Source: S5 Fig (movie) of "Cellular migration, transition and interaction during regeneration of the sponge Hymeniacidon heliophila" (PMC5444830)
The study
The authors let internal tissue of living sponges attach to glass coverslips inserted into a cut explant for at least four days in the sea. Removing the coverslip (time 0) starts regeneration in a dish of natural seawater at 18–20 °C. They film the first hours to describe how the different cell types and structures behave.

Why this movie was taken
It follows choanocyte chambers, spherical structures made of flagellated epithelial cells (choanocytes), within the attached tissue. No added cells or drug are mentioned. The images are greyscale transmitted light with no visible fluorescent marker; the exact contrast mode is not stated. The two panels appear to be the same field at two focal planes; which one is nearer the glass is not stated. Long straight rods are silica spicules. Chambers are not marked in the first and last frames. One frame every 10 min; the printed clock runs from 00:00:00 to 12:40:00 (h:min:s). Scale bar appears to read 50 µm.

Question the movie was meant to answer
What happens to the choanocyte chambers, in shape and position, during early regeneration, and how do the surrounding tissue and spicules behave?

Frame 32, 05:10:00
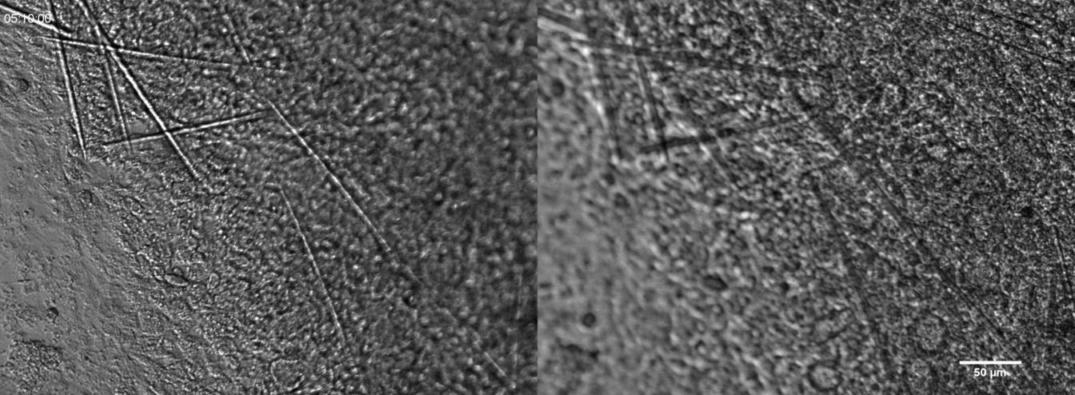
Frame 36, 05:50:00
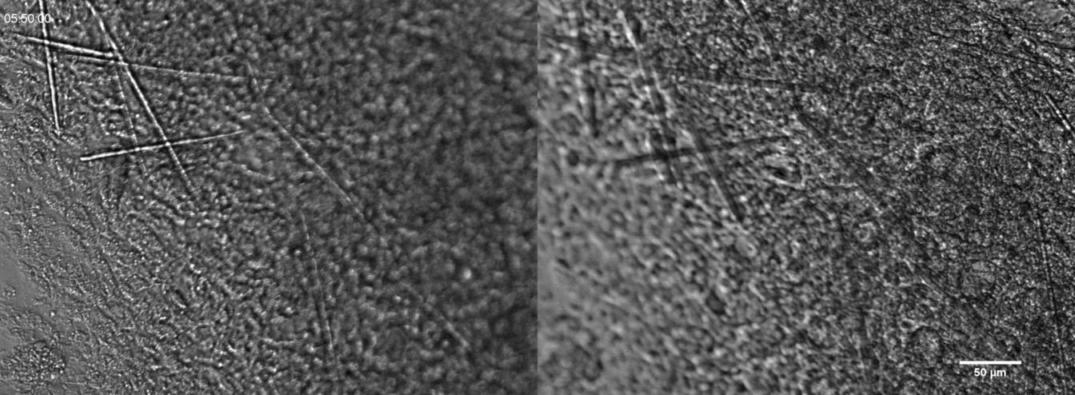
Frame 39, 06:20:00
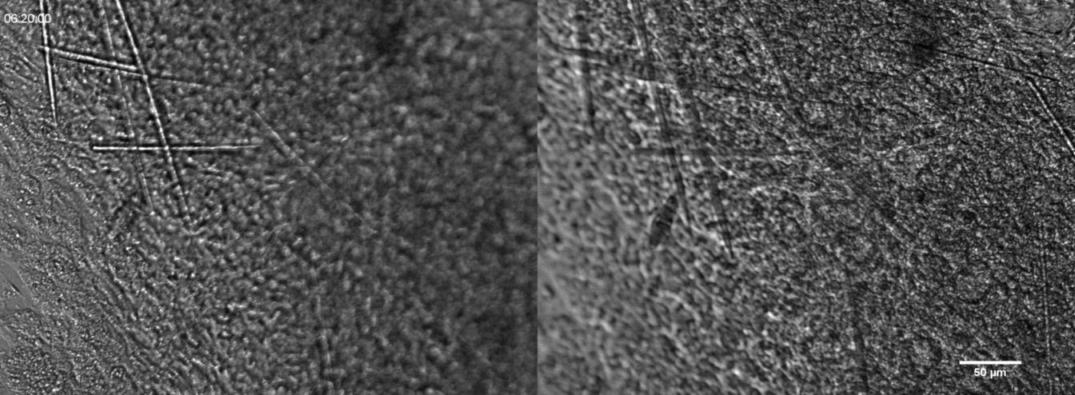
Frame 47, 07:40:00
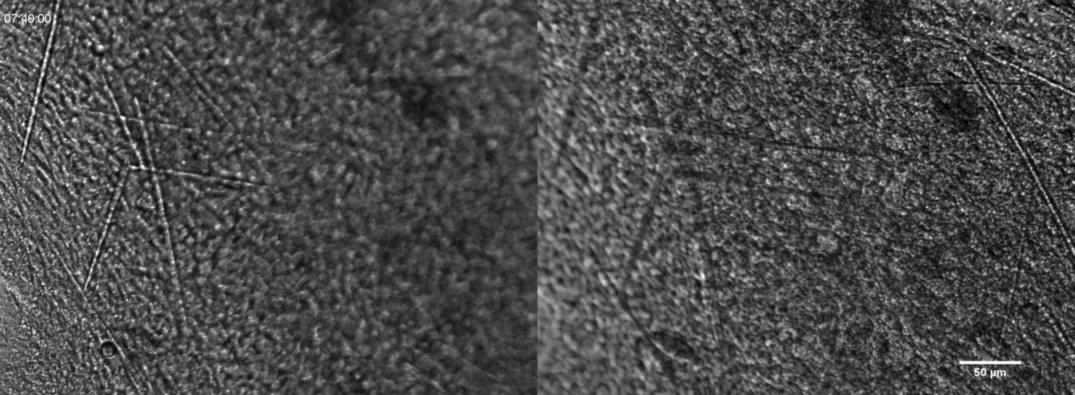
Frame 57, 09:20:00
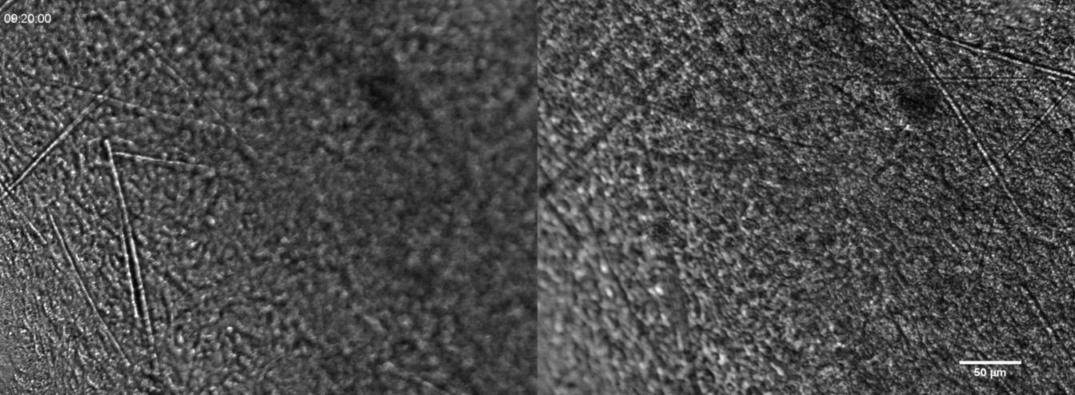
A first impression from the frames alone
Tissue flow along the margin reverses just as the rim finishes covering the bare glass. Seen: rods and chamber candidates drift one way along the edge until about 7:10-7:40. They then move outward and back the other way, with the rim fastest, by which time the once-bare zone in view is nearly filled. Inference: the main traction moves to other cells, or the rim starts pulling after contacting tissue or glass beyond the field. A change of flow direction tied to closure of a free zone would suggest long-range mechanical coupling in tissue that no longer has its canal system. The cause is not visible.

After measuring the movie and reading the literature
Sponge tissue flow turns around; cause unresolved
In one film of regenerating sponge tissue, the mass slid one way along its edge for about two hours and then turned outward and back, starting mostly in the lower part of the view, but the film cannot tell whether the rim, the interior or tissue out of view set off the turn.

The tissue does change direction, in the one field of the one specimen filmed. Its cause is untested: no mark on the glass survives through the turn, the field is too narrow to show what drives it, and no second explant or force perturbation is available.

Velocimetry in two focal planes, which are the same tissue and so not replicates, gives one history. Tissue drifts inward for about three hours, moves outward and down near four to five hours, runs down along the edge at about 16-27 µm/h until roughly 7:20, then moves outward and back up. Afterwards the rim is about twice as fast as the deep tissue, near 46 µm/h at its peak. This confirms the first reader's observation.

Drift is unlikely but not fully tested. A granular patch stays put by eye until about frame 38, although automatic tracking of it failed. Opposite simultaneous motions and rotating rods argue against rigid drift.

The order of turning is only partly clear. Lower rows turn before top rows in 9 of 10 column groups. Deep columns turn before those at x168-206 in 5 of 6 row bands. But deep columns precede the rim-side columns in only 2 of 6, and the earliest turns, near pair 41, are in poorly matched lower rim-side windows. So neither an interior-first nor a rim-first turn is established. Divergence is most negative at pair 45, suggesting brief compression, without an error estimate.

The tie to closure is weak but not refuted. A gap is still visible at frames 43-46, contrast in the marginal strip plateaus near frame 49, and the turn falls in between. An earlier change from inward to outward movement came hours before. The 'bare' zone is probably covered by basal epithelium.

I favour, at 45%, displacement by contracting or streaming tissue below or beyond the field. Rim pull (25%) and a passing rotation (25%) remain possible.

None of five other movies gives a clear replicate; S4 could not be measured reliably, and four movies were not opened.

The paper describes mass flow with chambers pushed and spun, and Fig 10 prints stills either side of the turn, but no reversal was found in the text read. The nearest paper opened describes velocity waves in epithelial sheets. What is left as new is one description of one turn.

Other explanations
1. The rim pulls after covering the zone or touching tissue beyond the field (about 25%). For: rim fastest after the turn; filling overlaps the turn; lower rim-side windows turn earliest (about pair 41) in both planes. Against: those windows match poorly; deep columns turn before x168-206 in 5 of 6 bands; a gap is still visible at frames 43-46; an earlier direction change came hours before filling. Not excluded.
2. Rotation or a passing vortex in fluid-like tissue (about 25%). For: rods rotate; the staggered, non-monotonic turn times fit it. Against: fitted rotation is small and noisy and no closed vortex is seen.
3. Stage or sample drift (about 3%). The granular patch stays put by eye to about frame 38, but template tracking of it had low correlation and failed, and there is no mark during the turn. Opposite simultaneous motions and rod rotation argue against rigid drift.
4. Focus change (about 2%): both planes agree.

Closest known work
Nearest opened: PMC5990758 (passages): velocity waves in migrating epithelial monolayers travel from the front backwards and would look like periodic velocity reversal in the moving frame; it cites rotation reversals in confined sheets. Same: slow collective velocity change over hundreds of µm and hours. Differs: thick sponge tissue, one turn, no resolved travel direction between interior and rim.
PMC5444830 (source; opened): same movie and mass flow, reversal not analysed.
PMC13404738 (passages opened): compression-driven gap closure in mouse epicardial sheets; no reversal found.
PMC9287330, PMC4556153, PMC4536211: search openings only, not opened; sponge contraction and regeneration.
Bond 1992 on continuous cell movement in sponges: memory only, not found.
Left as new: only the description of one turn of flow in one H. heliophila explant.

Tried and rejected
My own interior-to-rim reading was rejected on re-check: deep before rim side in only 2 of 6 row bands, with overlapping whole-column ranges. Single-pair velocimetry was too noisy around frames 40-50. Tracking of the granular patch and gap edge failed. A smooth-area threshold returned almost zero and was dropped. A zero-lag correlation of 0.05-0.10 between time averages suggests a weak image-fixed pattern; it does not serve as a drift control. S4 velocimetry is locked to static texture, and after median removal disagrees with rods seen by eye. A dark granule in S4 moves down, up and down again while nearby rods do not follow.

